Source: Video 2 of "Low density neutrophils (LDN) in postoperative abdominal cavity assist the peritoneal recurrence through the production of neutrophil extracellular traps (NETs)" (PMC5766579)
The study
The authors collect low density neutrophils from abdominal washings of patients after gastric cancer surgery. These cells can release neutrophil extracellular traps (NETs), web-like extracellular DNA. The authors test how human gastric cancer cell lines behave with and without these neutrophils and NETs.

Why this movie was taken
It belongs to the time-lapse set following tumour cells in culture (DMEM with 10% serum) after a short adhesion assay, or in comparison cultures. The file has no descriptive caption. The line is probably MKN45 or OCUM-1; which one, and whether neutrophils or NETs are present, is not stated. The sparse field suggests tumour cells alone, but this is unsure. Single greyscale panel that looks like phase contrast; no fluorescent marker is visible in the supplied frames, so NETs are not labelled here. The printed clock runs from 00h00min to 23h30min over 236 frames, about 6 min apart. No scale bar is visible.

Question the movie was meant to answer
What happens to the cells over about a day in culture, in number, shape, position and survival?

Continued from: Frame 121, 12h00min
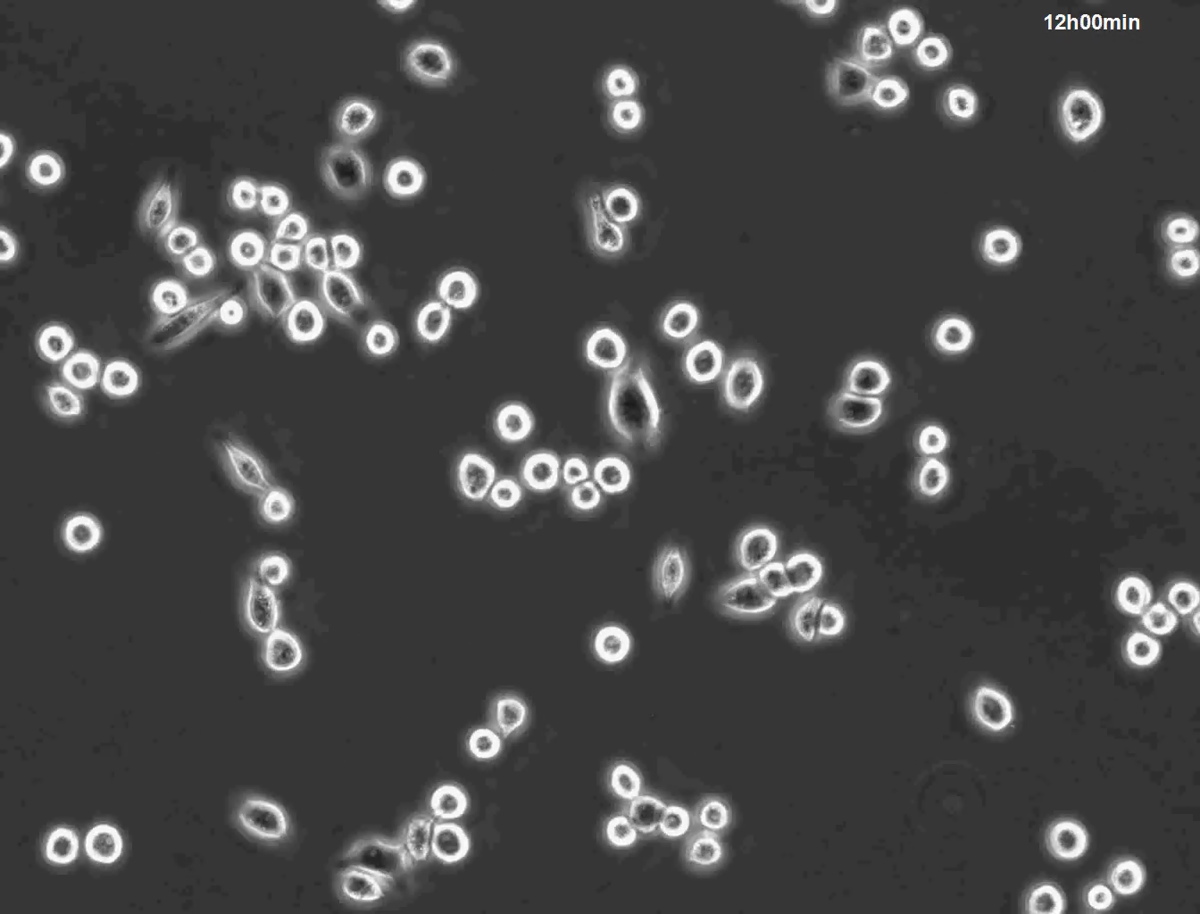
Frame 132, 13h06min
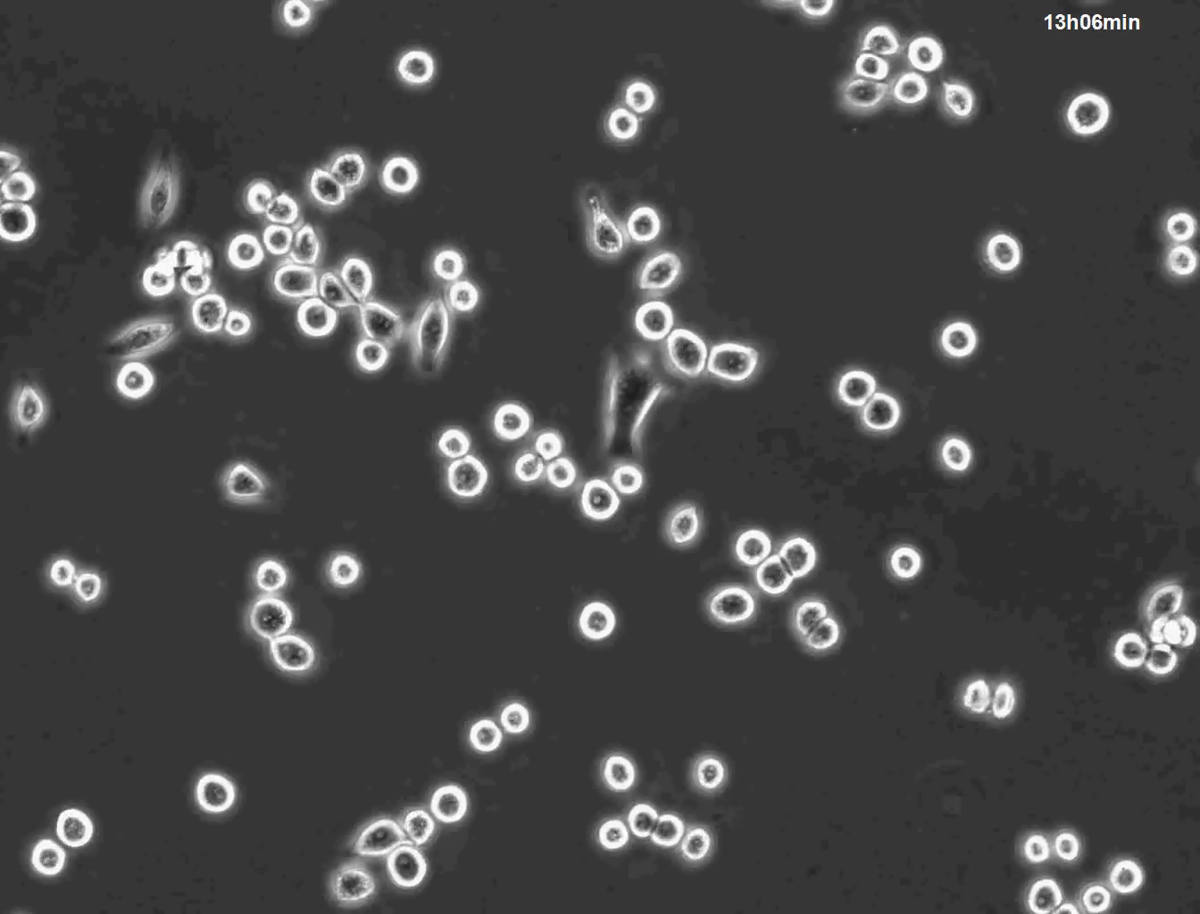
The tumour cells are in another burst of division, with at least five visible and the count rising from about 103 to about 109. By 12h24 the lone round cell at the left, the central cell of the left foursome and a large lower-right cell are bright and lumpy; by 12h36 each is two smooth daughters, again pointing to blebbing around cytokinesis rather than death. One of an upper-left pair follows at about 12h42, while its partner elongates. The right-hand oval cell rounds up by about 12h24 and is two cells by 13h06, consistent with mitotic rounding.

Newborn cells also join clusters: the foursome's daughters move to the neighbouring spindle by 12h42. The bright body left of the upper-left aggregate could be stacked or dividing cells. The one in the right-edge cluster appears as an intact cell slides onto its neighbour between 12h54 and 13h06, so stacking probably explains it.

The broad central cell widens again and stays spread, so its narrowing was temporary. A left-hand spindle shortens by 12h54, while the lower-left spindle rounds up and remains undivided, perhaps premitotic. I see no clear death.

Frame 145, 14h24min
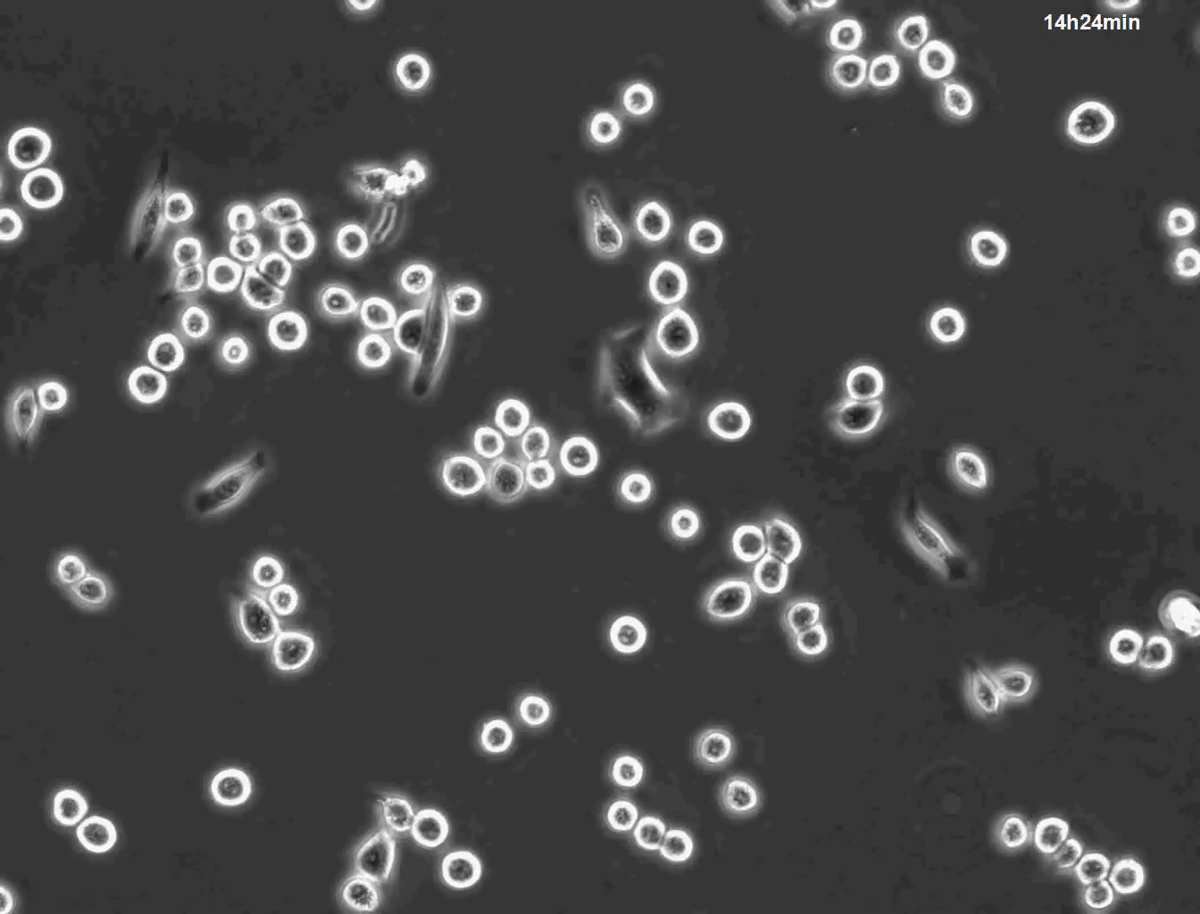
The tumour cells put this interval into attachment more than division: the count is about 110, near the previous 109, and I cannot confirm a completed division. Lone cells spread best. The left-hand teardrop and a round right-hand cell are spindles with thin dark tips by 13h48 and still hold at 14h24, and the spindle beside the upper-left aggregate lengthens too. Their grip has resisted contraction for at least half an hour, though nothing here reports whether the adhesions have matured. The broad central cell narrows around 13h48, then widens again, so its lamella is probably cycling.

Release continues elsewhere. A left-hand spindle rounds by 13h30 without dividing, shifts several diameters and meets another spindle by 14h12, so rounding need not signal mitosis.

The bright body beside the aggregate separates into intact cells by 13h48, supporting stacking or division. The right-edge body stays intensely bright; because it formed from overlapping cells, stacking remains likelier than death, which cannot be excluded. Above the aggregate, a round cell that was smooth at 14h18 is two bright lumps at 14h24 beside a neighbour that stays spread, so it is probably cleaving. A thin curved strip nearby, absent six minutes earlier and touching neither cell, is probably a passing fragment rather than a retracting tail.

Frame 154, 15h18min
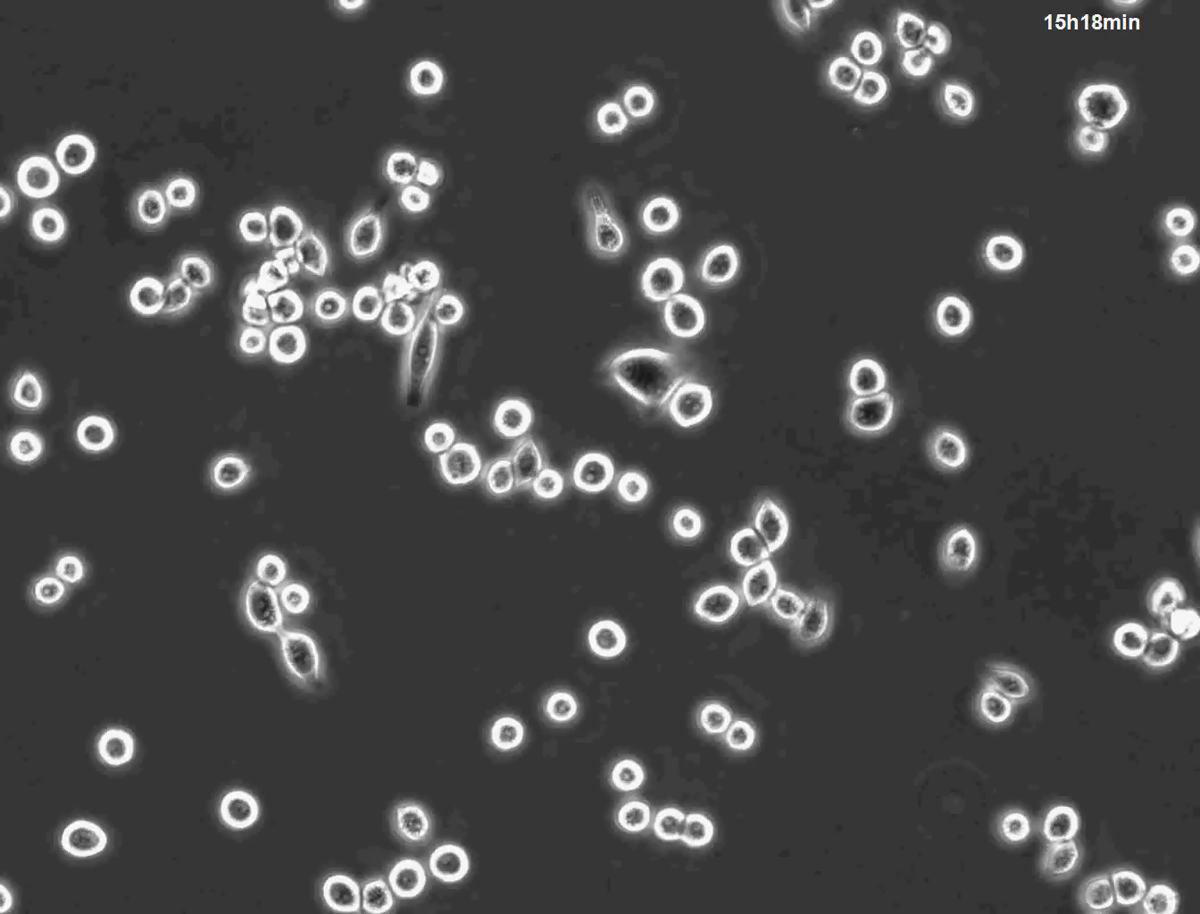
The tumour cells now release most of the attachments that had held through the previous interval. The lone left-hand and right-hand spindles shorten, as does the one beside the upper-left aggregate. The left-hand cell keeps one trailing tip until 15h00, then rounds by 15h18 without dividing. Its slow contraction suggests actomyosin pulling in the body as the last adhesion yields. The broad central cell also compacts, while the spindle right of the aggregate holds.

The ragged cells above the aggregate become three smooth cells by 14h48, and the strip beside them is already gone at 14h30: the round cell divided and its spread neighbour then rounded up, so damage is unlikely. In the upper-right cluster, another cell is lumpy at 15h12 and probably two daughters by 15h18. Bright bodies in the aggregate could be dividing or stacked.

About 115 cells are visible, up from 110, partly by entry: a small cell arrives from the right and joins the large upper-right one. The right-edge bright body's survival remains uncertain.

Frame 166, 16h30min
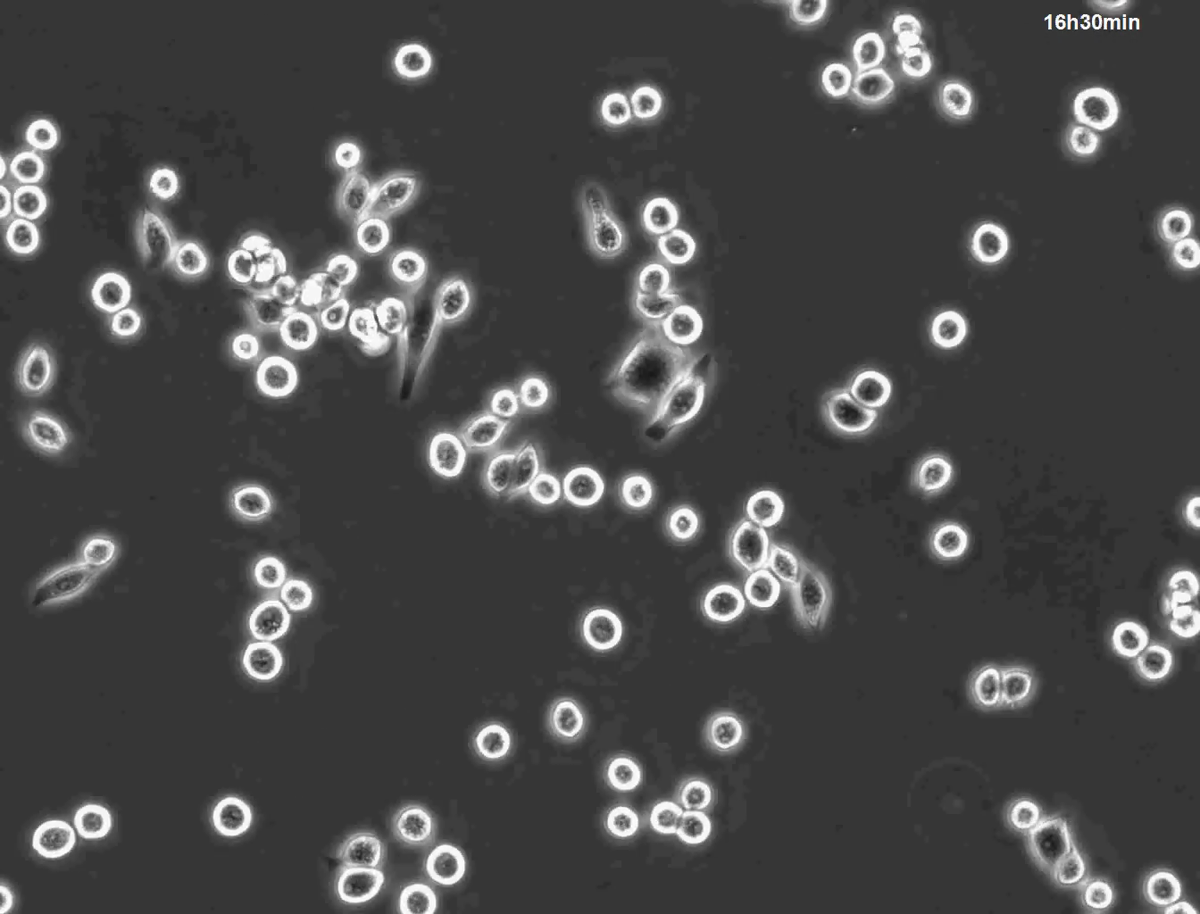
The tumour cells pass through another burst of division: four cells clearly divide, although stacking and edge traffic leave the visible count only slightly higher, at roughly 117. A round cell in the upper-centre group is two daughters by 15h24. The two large round cells near the left edge split in turn, one by 15h54 and the other, waisted at 16h06, by 16h18. The round cell above the central chain moves down against it, turns lumpy at 15h42 and is two small daughters by 15h54.

The upper-left aggregate opens and recloses. Its bright lumps resolve into a row of small intact cells by 15h42, then cells pile up again by 16h30, which favours weak cell-cell contacts and stacking over death.

Spreading partly recovers: the broad central cell flattens again, probably by re-extending its lamella, and its round neighbour becomes a dark-tipped spindle. A lower-left spindle lengthens, shortens by 16h06, then re-extends. The right-edge bright body begins to resolve into cell outlines, making death less likely.

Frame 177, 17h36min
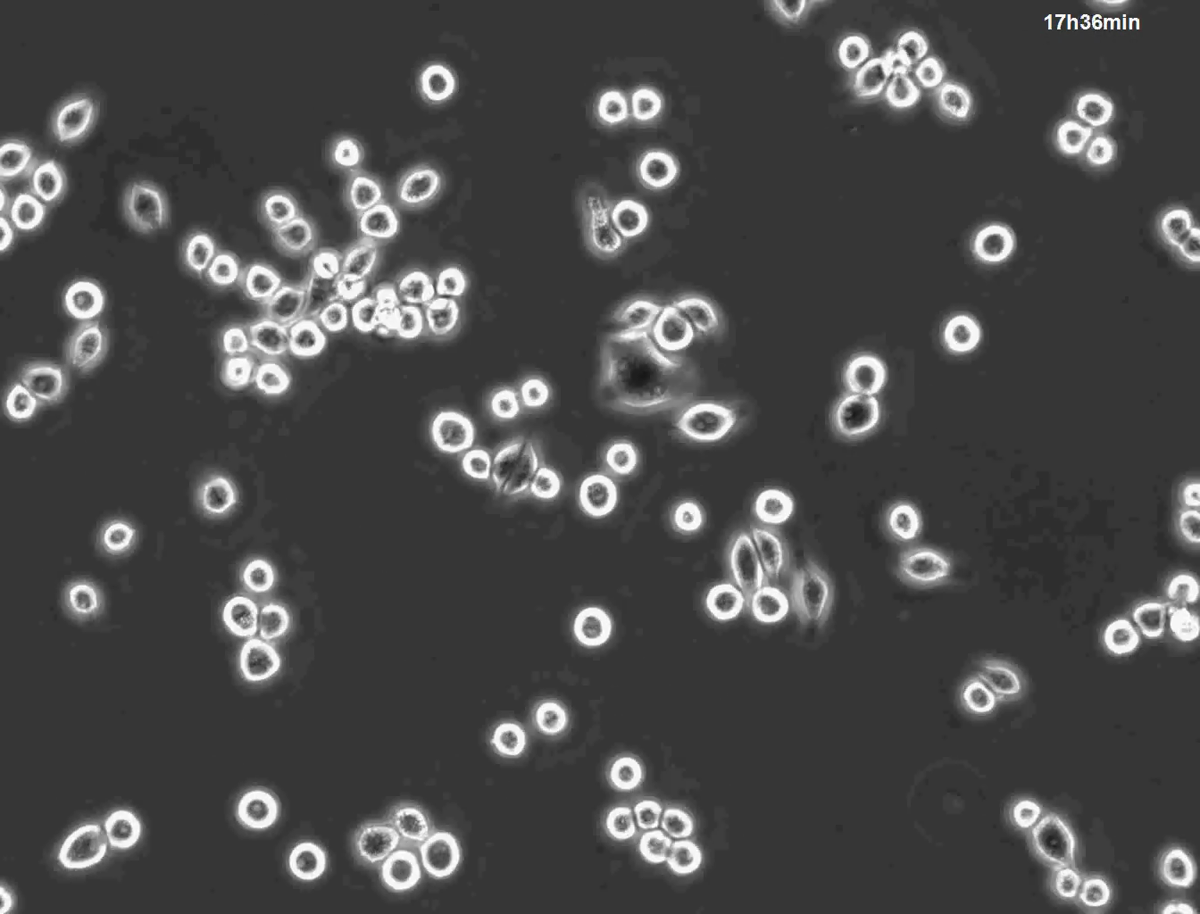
The tumour cells keep dividing while most recent attachments come undone. The largest round cell in the upper right becomes two daughters beside its smaller neighbour by 17h00. Below the upper-left aggregate, a large round cell is waisted at 17h24 and two cells by 17h36, showing cytokinesis directly. A ragged cell at the aggregate's right end at 17h12 becomes smooth, so blebbing around division is likely. About 120 cells are visible, only slightly more than before.

Two left-hand cells stretch end to end by 16h54, then shorten by 17h24; a nearby cell follows a similar cycle, and the lower-left spindle rounds without dividing. The long spindle right of the aggregate also contracts, so even persistent adhesion yields, probably to actomyosin pull. The broad central cell narrows, then re-expands its lamella as its dark-tipped neighbour retracts.

The aggregate loosens into flatter, separate cells, while a lone cell joins the bottom-centre group by encounter. The right-edge bright body's survival stays uncertain.

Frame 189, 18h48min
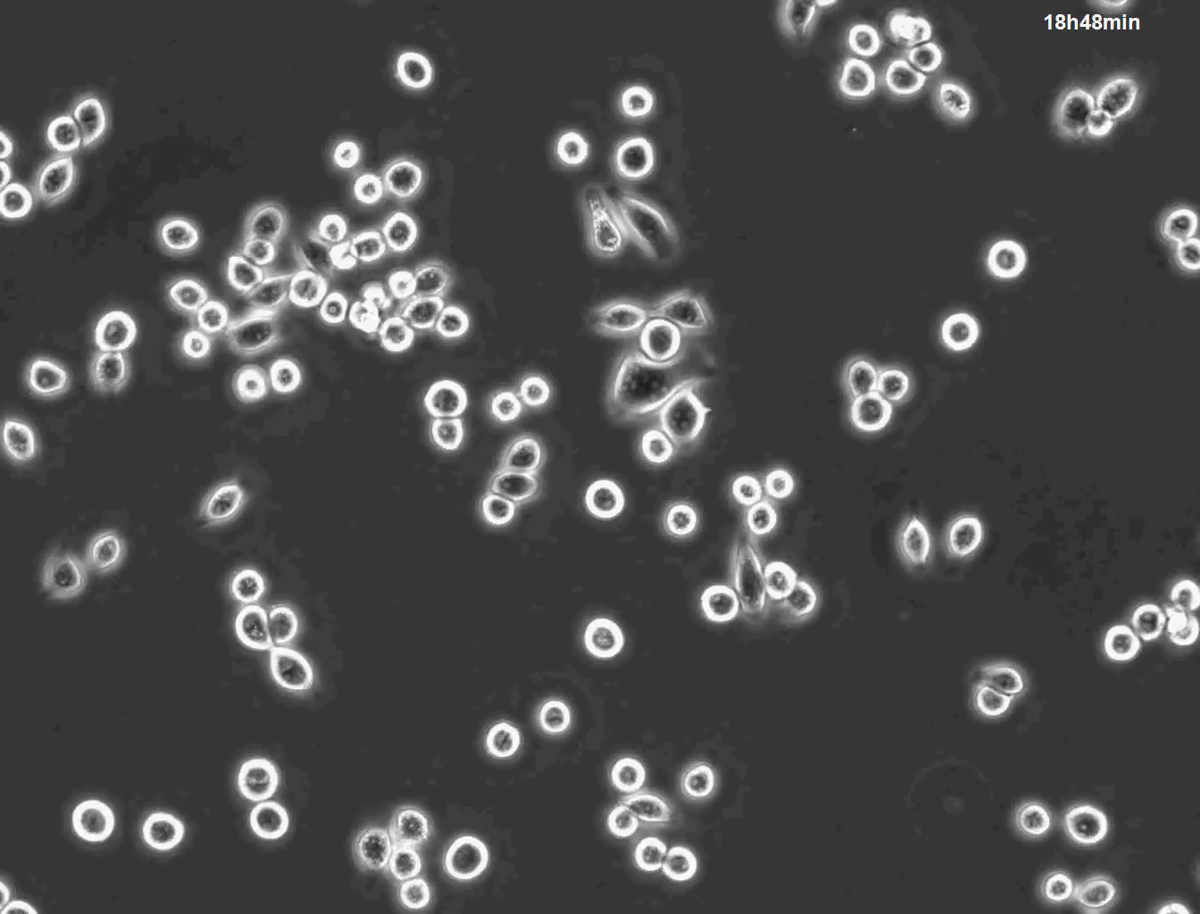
The tumour cells go through another burst of division, while other cells trade neighbours for grip on the surface. Three divisions are clear: the upper cell of the right-hand pair is lumpy at 17h48 and two daughters by 18h00, one in the four-cell group at the lower left follows the same course, and the round cell above the centre-right cluster splits by 18h12. The aggregate's right end probably adds another. About 124 cells are visible, against 120, with some leaving at the right edge.

Spreading strengthens in places. A round upper-centre cell lengthens steadily from 18h00 into a broad spindle that still holds, and two of the upper-right trio flatten. The broad central cell instead narrows as a neighbour presses against it, perhaps through competition for substrate or its usual lamellar cycling. The lower-right spindle rounds without dividing, and its chain breaks into two pairs by 18h36, consistent with weak contacts giving way.

The newly bright body in the upper-right cluster could be dividing or stacked cells; I see no clear death.

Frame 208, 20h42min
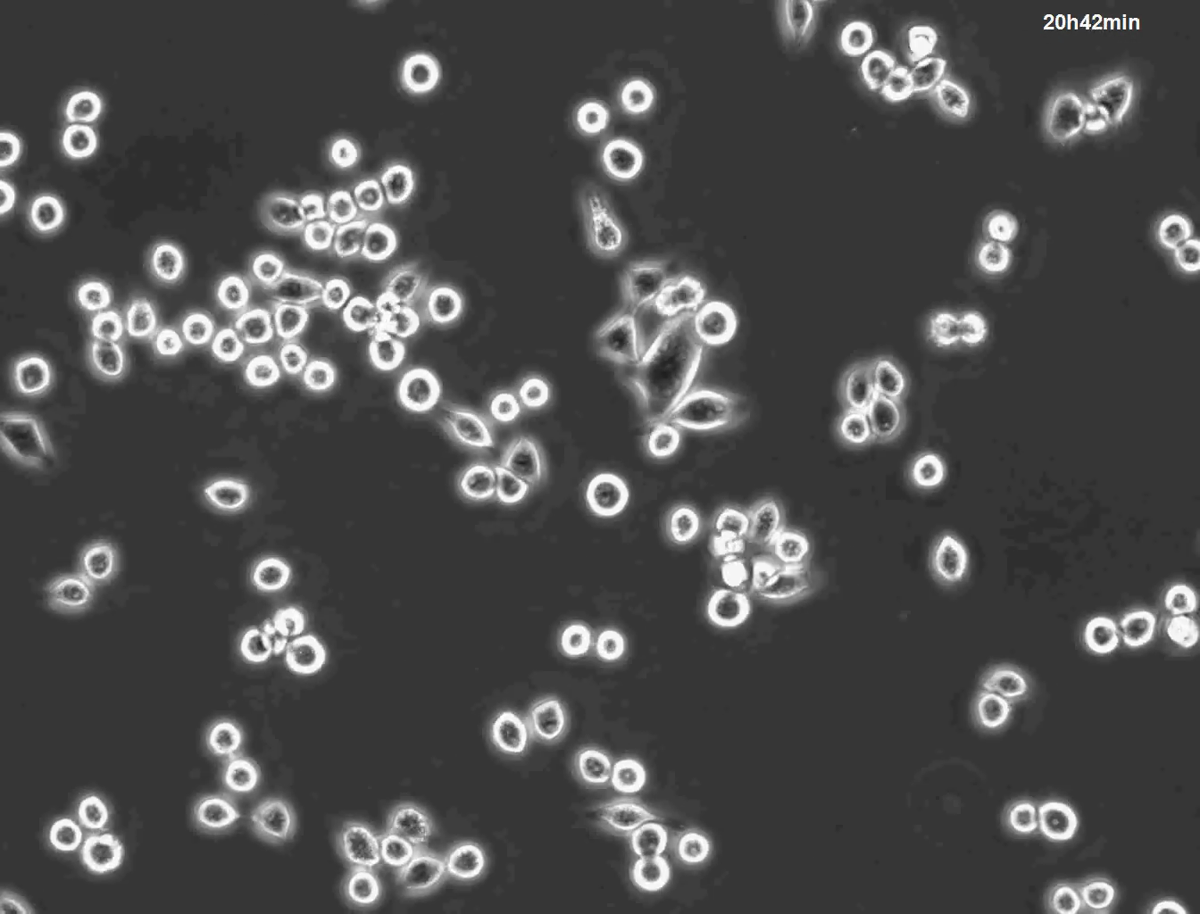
The tumour cells divide faster than in any earlier interval, about a dozen times in under two hours, raising the visible count from about 124 to about 135. A cell of the right-hand trio divides by 19h06, and both members of the lower-left vertical pair divide in turn by 19h48, as do a large sphere in the neighbouring lower-left group and one of two spheres that met nearby. In the centre-right cluster, three touching cells turn lumpy between 19h30 and 19h42, so its tightening is probably near-simultaneous cleavage; one is the former spindle, which rounds by about 19h24, so its retraction was mitotic. One cell left of the aggregate cleaves at 20h12 and another in a lower-left group at 20h30. Isolated spheres follow the same course: the lower-centre one, crossed by a faint bar at 19h00, cleaves at 19h54, and the two on the right at 19h36 and 20h42. Mitosis therefore proceeds without neighbours or lasting spreading.

The upper-centre spindle shortens by 19h24 and joins the central group, suggesting crawling. The upper-left aggregate separates into two groups, its transient bright bodies resolving into intact cells. Persistent bright bodies at the right edge and upper right leave death possible there.

